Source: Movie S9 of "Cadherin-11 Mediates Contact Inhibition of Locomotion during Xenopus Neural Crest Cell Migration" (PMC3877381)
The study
The authors ask what the cell-cell adhesion molecule cadherin-11 (Xcad-11) does in migrating cranial neural crest (CNC) cells of Xenopus laevis embryos, including how these cells respond when they touch each other.

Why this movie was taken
It is one of a series of explant confrontation assays, in which two pieces of CNC tissue are cultured side by side. Green: wildtype explant labelled with the membrane marker GAP43-GFP. Red: explant labelled with GAP43-mcherry and coinjected with an Xcad-11 morpholino (to deplete the endogenous protein) plus dn-Xcad-11, a full-length Xcad-11 with point mutations designed to block its adhesive function. Yellow marks areas where red and green signals overlap. Single panel, spinning disc confocal, 10x objective. The caption states one image every 3 min; the printed clock runs from 0 to about 9 h 56 min over 159 frames, nearer 3.8 min per frame. Scale bar 50 µm.

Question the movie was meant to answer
How do the two explants behave where they meet, and does the area of overlap between them change over time?

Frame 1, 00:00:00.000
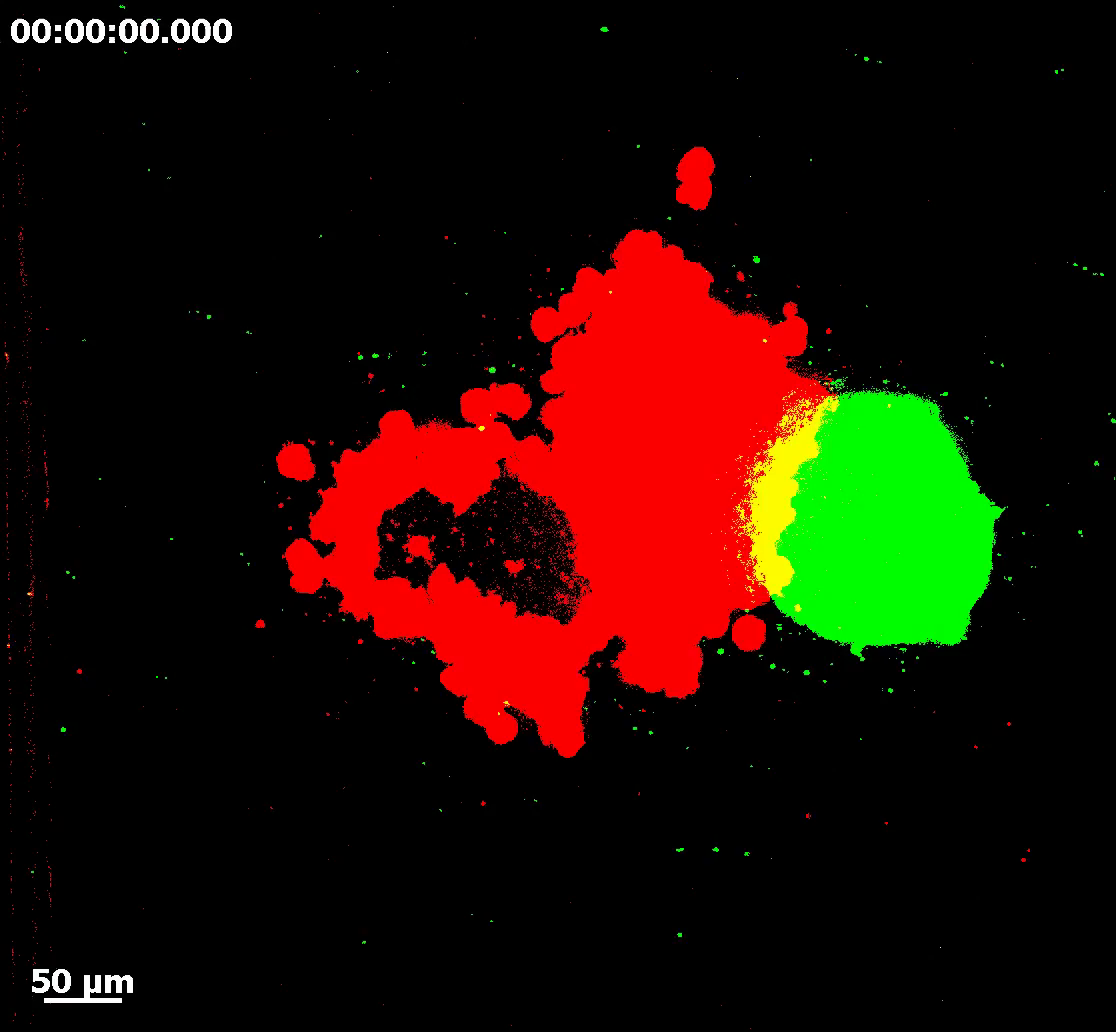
Cranial neural crest cells normally leave the embryo's dorsal neural folds and migrate as loosely cohesive streams into the pharyngeal arches. In culture on fibronectin, explanted crest attaches, spreads and disperses. In other work, colliding crest cells collapse protrusions and repolarise away from each other (contact inhibition of locomotion), so two normal migratory explants overlap very little (PMC4552721). Cadherins help cells sense that contact, and cadherin-11 also supports protrusive activity. Here a wildtype explant carrying GAP43-GFP confronts a GAP43-mCherry explant whose endogenous Xcad-11 is depleted and replaced by an adhesion-blocked form, testing whether homophilic adhesion is needed to recognise and respect the neighbour.

At the start the tissues already touch, but neither has spread. The wildtype explant is a compact, nearly smooth-edged mass about 160 µm across, with almost no protrusions. The adhesion-impaired explant covers nearly three times its area, is irregular, encloses a cell-free gap, and sheds rounded cells roughly 20 µm wide at its margin; weak cohesion could explain this, but so could dissection or incomplete attachment. Co-signal forms a crescent some 20–30 µm deep along the contact, only a cell or two, covering about 14% of the wildtype area. Because the signals are thresholded, this could be tissue pressed over tissue or out-of-focus light rather than true invasion, so it serves as the baseline.

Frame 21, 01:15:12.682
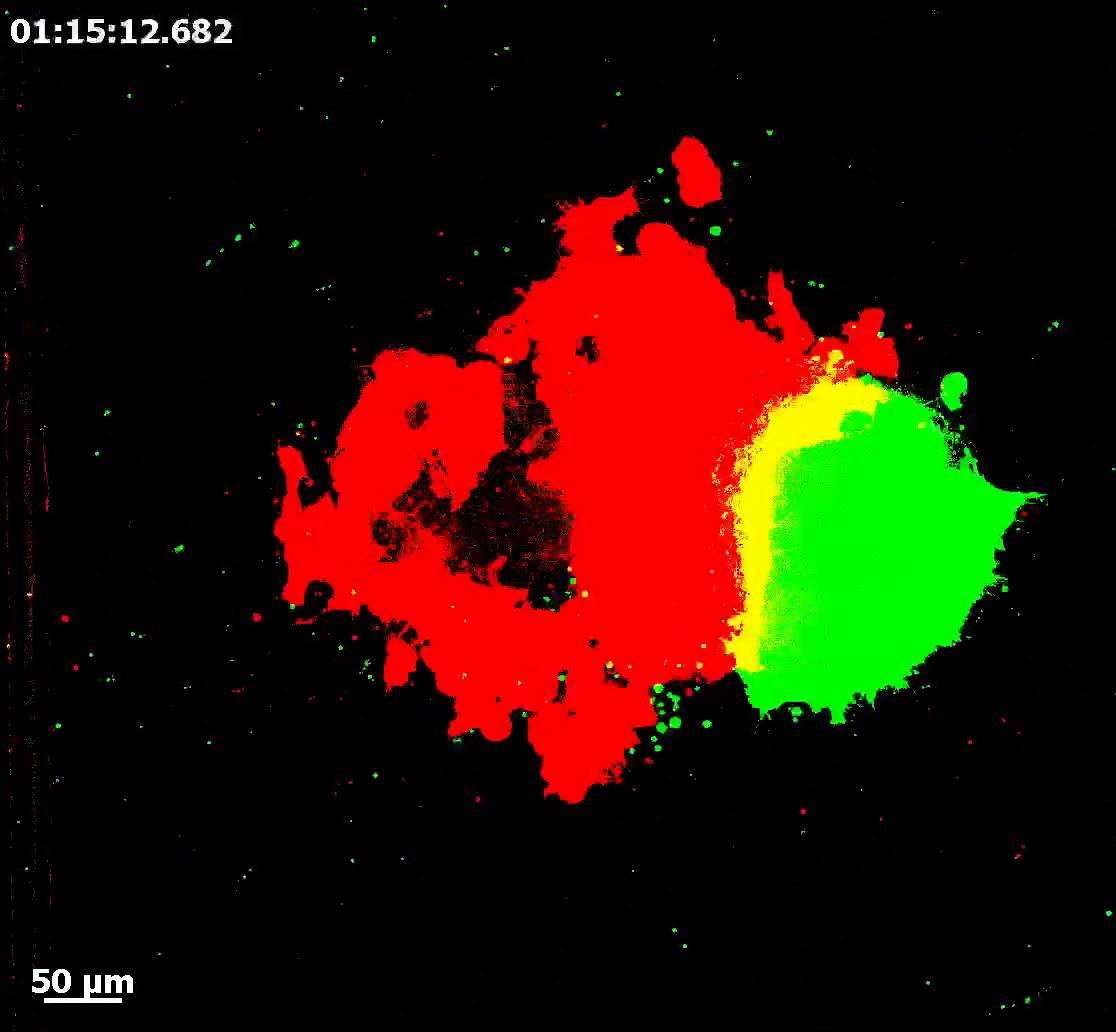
Both explants are now attaching and spreading. The wildtype mass sends spiky protrusions from its free edges and draws one side into a point facing away from its neighbour, growing from about 160 to 220 µm along the axis of the contact. Outward-biased protrusion would fit contact inhibition, but cell-free substrate is also available there. Many rounded adhesion-impaired cells flatten, elongate and extend processes, mostly after about 40 min, and begin to encroach on their gap. Much of their earlier roundness was therefore probably pre-spreading, and blocking Xcad-11 adhesion has not abolished their protrusive activity.

The overlap lengthens from roughly 130 to over 200 µm but remains only 20–35 µm deep. It thickened and wrapped around one wildtype shoulder within the first half hour, and impaired cells later crept along that flank. At mid-contact it shifts about 10 µm into the impaired explant without deepening, so the growth reflects a longer shared border, probably with marginal overlapping, rather than deep invasion.

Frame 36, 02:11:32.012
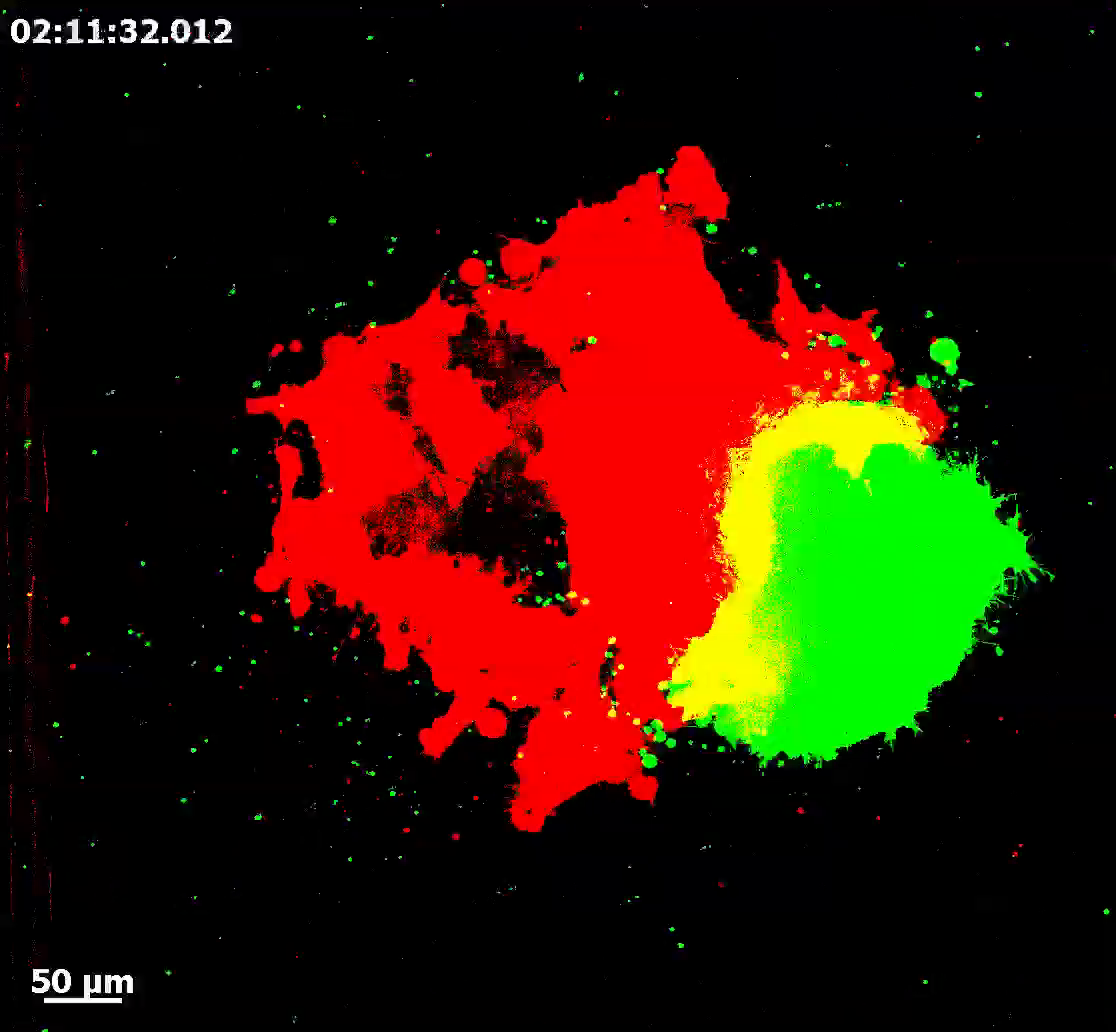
The border is now becoming genuinely interpenetrated in places, which revises the earlier reading of marginal overlap only. Wildtype cells on one flank advance about 35–40 µm into the impaired tissue, mostly between about 1 h 34 and 1 h 53, then hold that ground. Overlap there reaches roughly 70 µm, several cells deep, while mid-contact stays near 30 µm. The mCherry signal fades gradually at that deep limit instead of following cell outlines, so some of the depth may be out-of-focus light.

On the opposite flank, impaired cells keep creeping around the wildtype shoulder, and a tongue of mCherry-labelled membrane enters the wildtype mass by about 1 h 53. It later shortens slightly but persists. Mixing therefore runs both ways, suggesting that contact no longer reliably triggers retraction, probably because homophilic Xcad-11 binding is missing across the border. Cells sliding over or under each other would give the same co-signal.

Wildtype cells withdraw their first pointed process between about 1 h 34 and 1 h 53, then from about 2 h rebuild a broader point beside it, tipped with fine spikes, so their motility remains intact and still faces away from the contact. Impaired cells also spread outward, and the detached cell beside them rejoins the sheet, showing that some cohesion probably remains.

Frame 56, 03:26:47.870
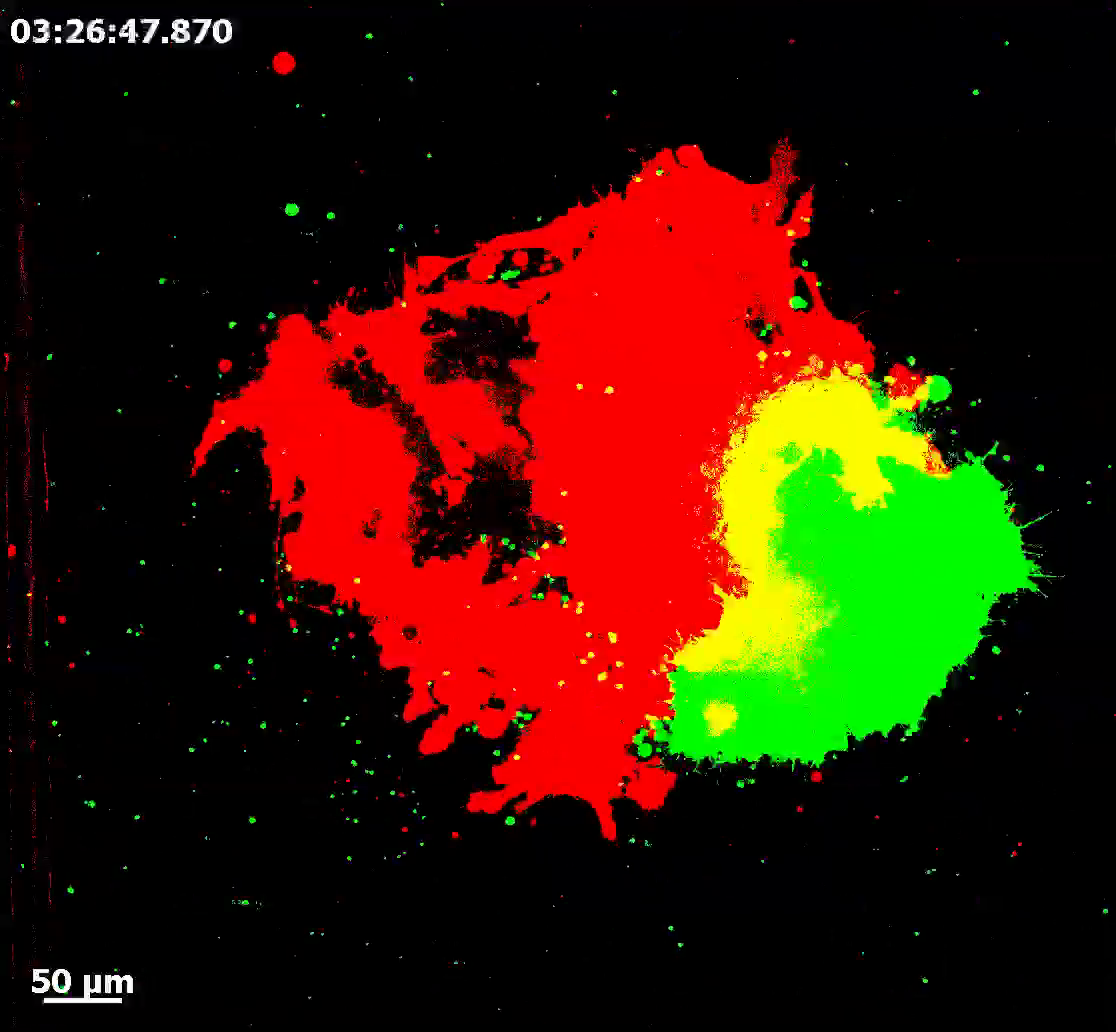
The two tissues keep remodelling their shared zone instead of separating. On the shoulder flank, overlap thickens from about 27 to 45 µm as it extends outward into impaired territory, and the mCherry tongue regrows, mostly after 3 h, reaching roughly 20 µm further into the wildtype mass. Its earlier shortening was therefore not a lasting retreat.

On the other flank, a rounded, cell-sized mCherry patch separates from the border by about 2 h 30 and at first lies partly outside the wildtype margin. Wildtype cells advance some 20–35 µm over the bare substrate beside it and enclose it by about 2 h 53; over the next half hour it shifts about 18 µm further in. This is probably a single impaired cell that its neighbours overran before it moved among them, over or under its hosts, so its entry began with wildtype advance rather than clear invasion. Wildtype cells along that edge lose most of the co-signal, while deep overlap, still about 70 µm, now lies nearer mid-contact. Overlap is thus dynamic, and some local sorting persists.

Impaired cells also fill a notch in their free margin, bridge around a small gap, and extend a tapered process about 35 µm outward. Blocking Xcad-11 adhesion spares their motility, and the wildtype free edge farther from the contact barely advances.

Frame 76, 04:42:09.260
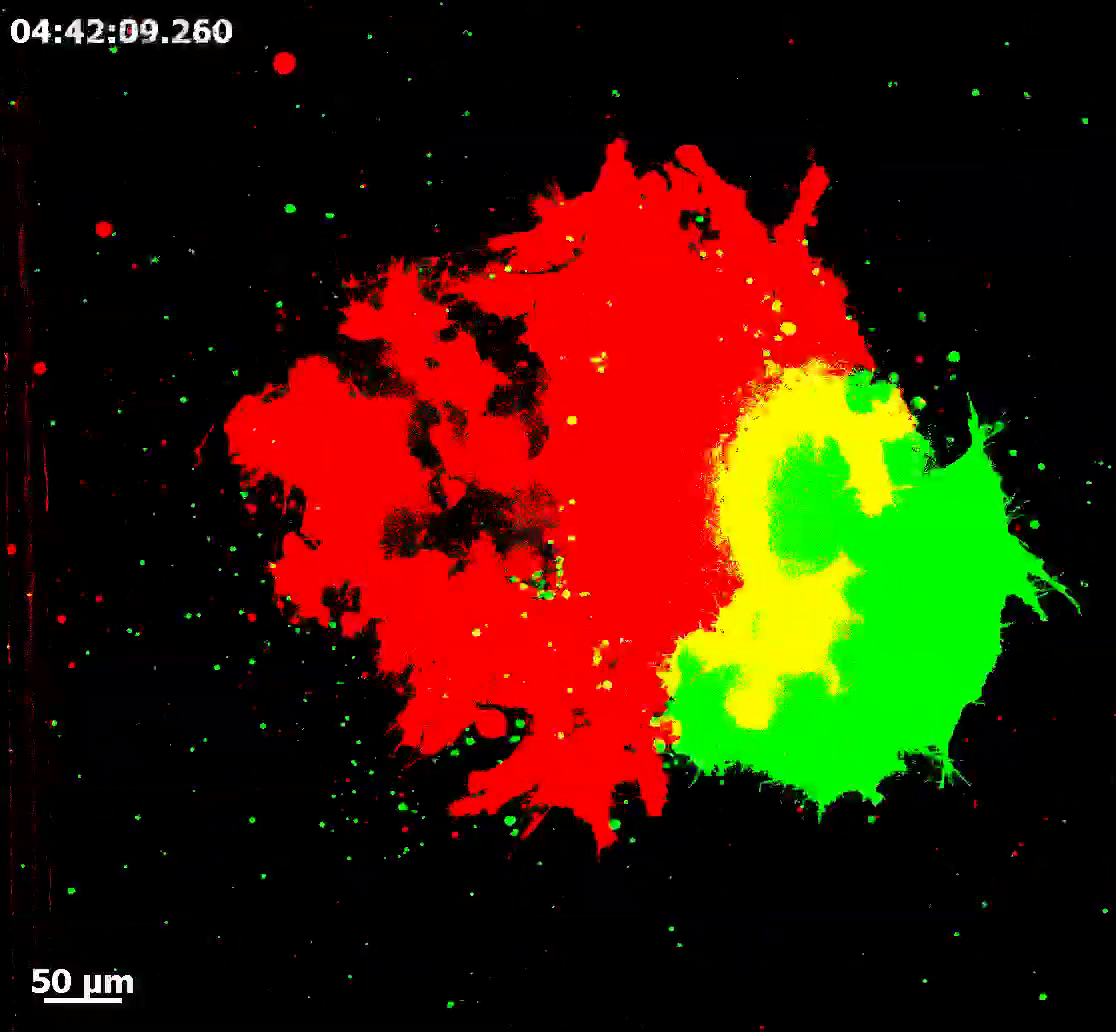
Interpenetration deepens most on the flank where the separate mCherry patch had entered. That patch moves about 20 µm farther into wildtype territory while the main overlap spreads toward it, and the two join between about 4 h 16 and 4 h 31. Overlap there now reaches roughly 100 µm from the border, up from about 70 µm. The patch was probably an advance cell or small group later met by its neighbours, though their vertical order is unresolved.

On the shoulder flank, impaired cells replace one tongue with another. The mCherry tongue that had regrown shrinks back by about 4 h 12, while a second one just outside it extends to a similar depth; between them they briefly enclose a spot of wildtype signal alone. By 4 h 42 only the newer tongue remains, and a small wildtype-only spot has opened nearer the shoulder's edge. Cells there are exchanging places, without a collective retreat.

Wildtype cells send out spikes up to about 35 µm long and push one free margin outward by about 25 µm, so their edge is advancing again. Far from the contact, impaired cells withdraw the tapered process and reopen the notch, while partly filling the interior gap. Weak cohesion could explain this instability, but ordinary dispersal could too.

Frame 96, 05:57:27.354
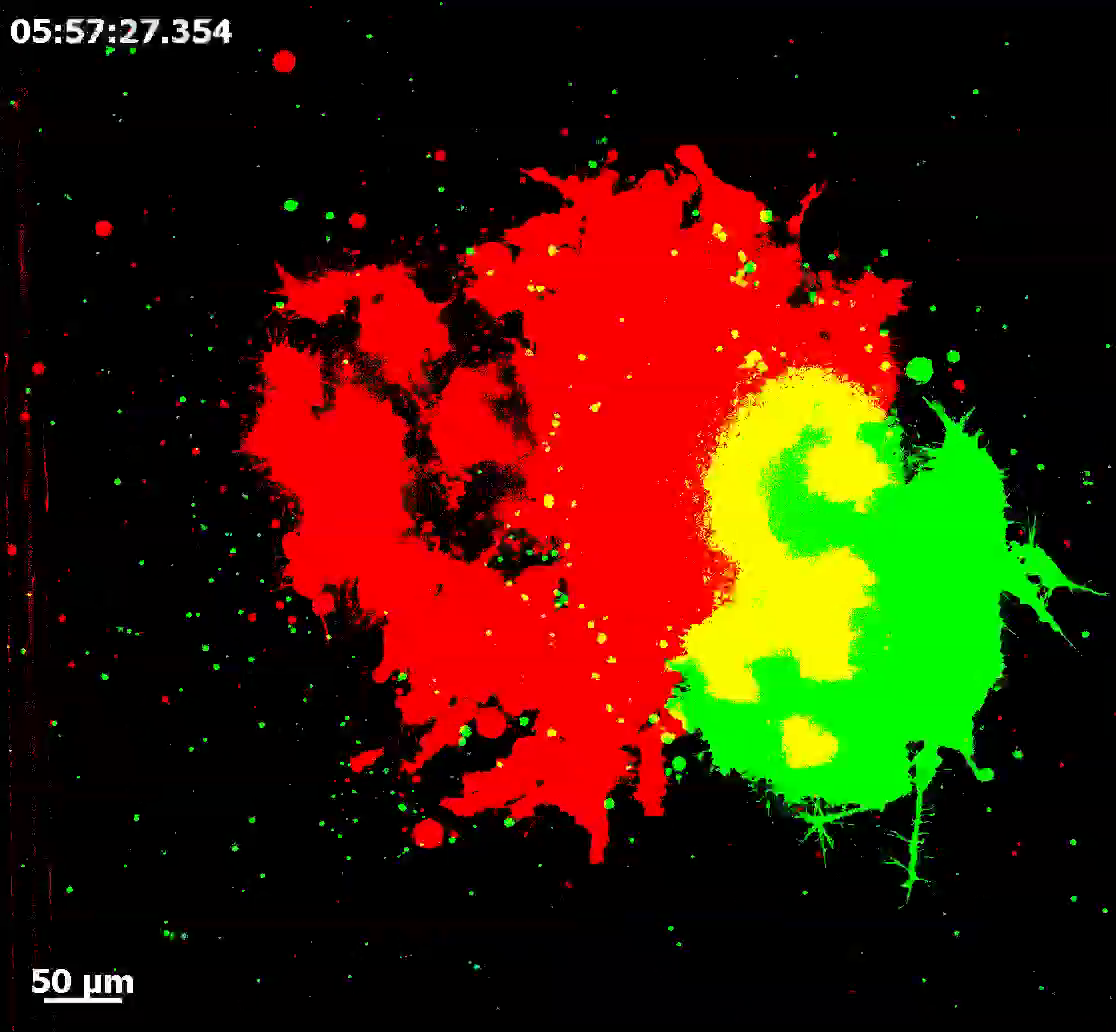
Impaired cells now lie inside the wildtype explant as separate individuals or small groups as well as on a continuous front. The lobe that the cell-sized mCherry patch had joined divides, and its leading part pinches off by about 5 h 35, probably the same cell or a close neighbour, while the rest stays with the main overlap. The freed patch travels roughly 25 µm deeper by 5 h 57, about 1 µm/min, so its membrane is probably that of a motile cell rather than passively compressed tissue. The main overlap also gains about 10 µm and broadens.

On the shoulder flank, the narrow mCherry tongue rounds into a wider lobe without advancing, while impaired cells extend past the wildtype shoulder. Failed contact repulsion fits this, but vertical layering remains unresolved.

Wildtype cells stay protrusive: one process lengthens to nearly 100 µm, bearing fine side branches, although most of the mass remains compact. On the impaired explant's far side, a small cluster shifts outward and its bridge to the main sheet breaks, consistent with weak cohesion or ordinary dispersal.

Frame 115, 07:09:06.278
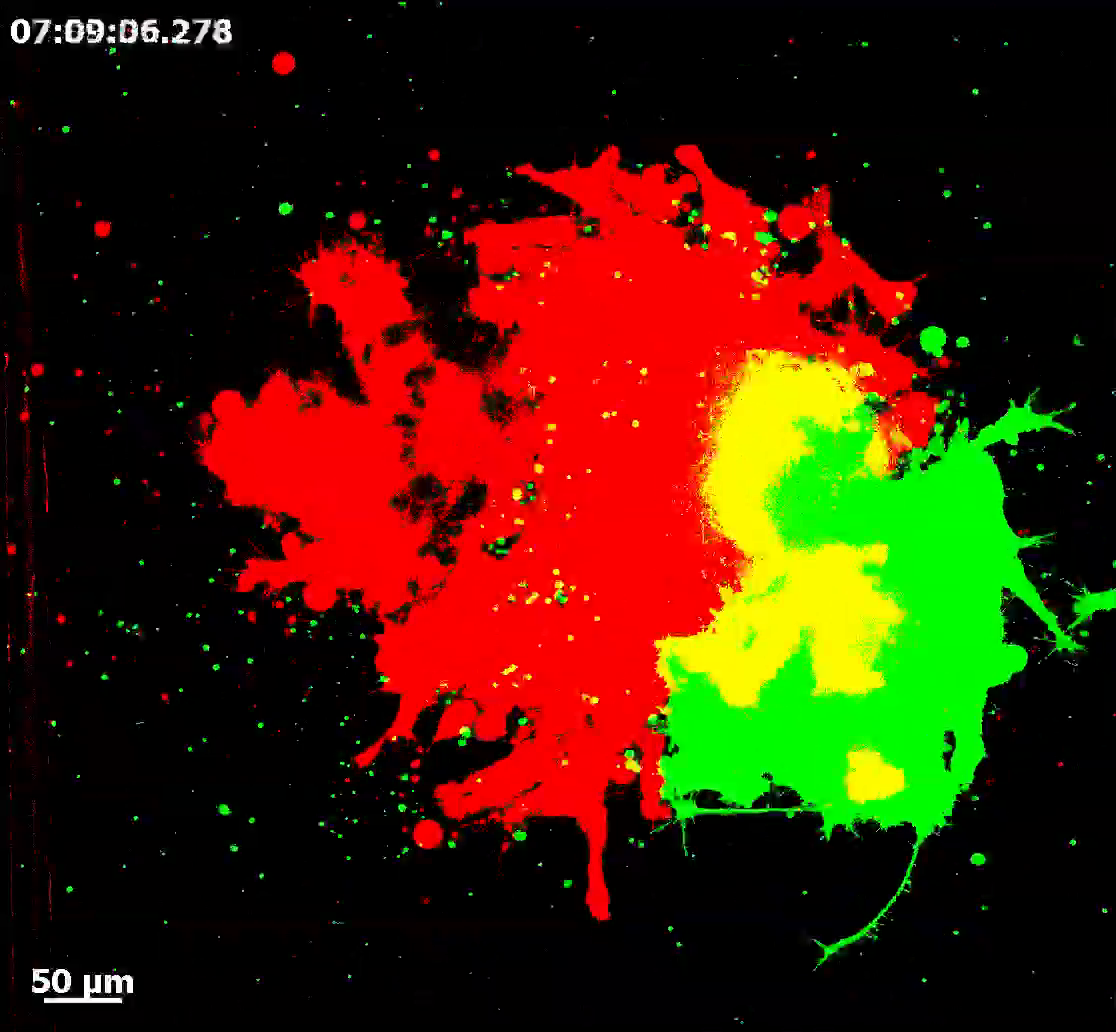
Interpenetration continues but becomes selective: impaired cells move deeper on one flank while the shoulder flank sorts them out. The isolated mCherry patch travels another 45 µm or so, mostly between 6 h 31 and 6 h 46 at about 2 µm/min, then nearly stops near the wildtype free margin. That burst supports an actively migrating cell or small group. The main overlap gains roughly 20 µm in depth.

On the shoulder flank, the inner mCherry lobe withdraws to the wildtype edge by about 6 h 46, and impaired cells then appear just outside it. The invaders probably crawled out, so some contact response may survive.

Wildtype cells spread along the opposite flank and beyond their old free margin, extending long processes as small gaps open, suggesting thinning or loosening of their mass. Impaired cells advance about 30 µm on their far side, where the separated cluster reconnects, so their contacts are weak or labile but not absent.

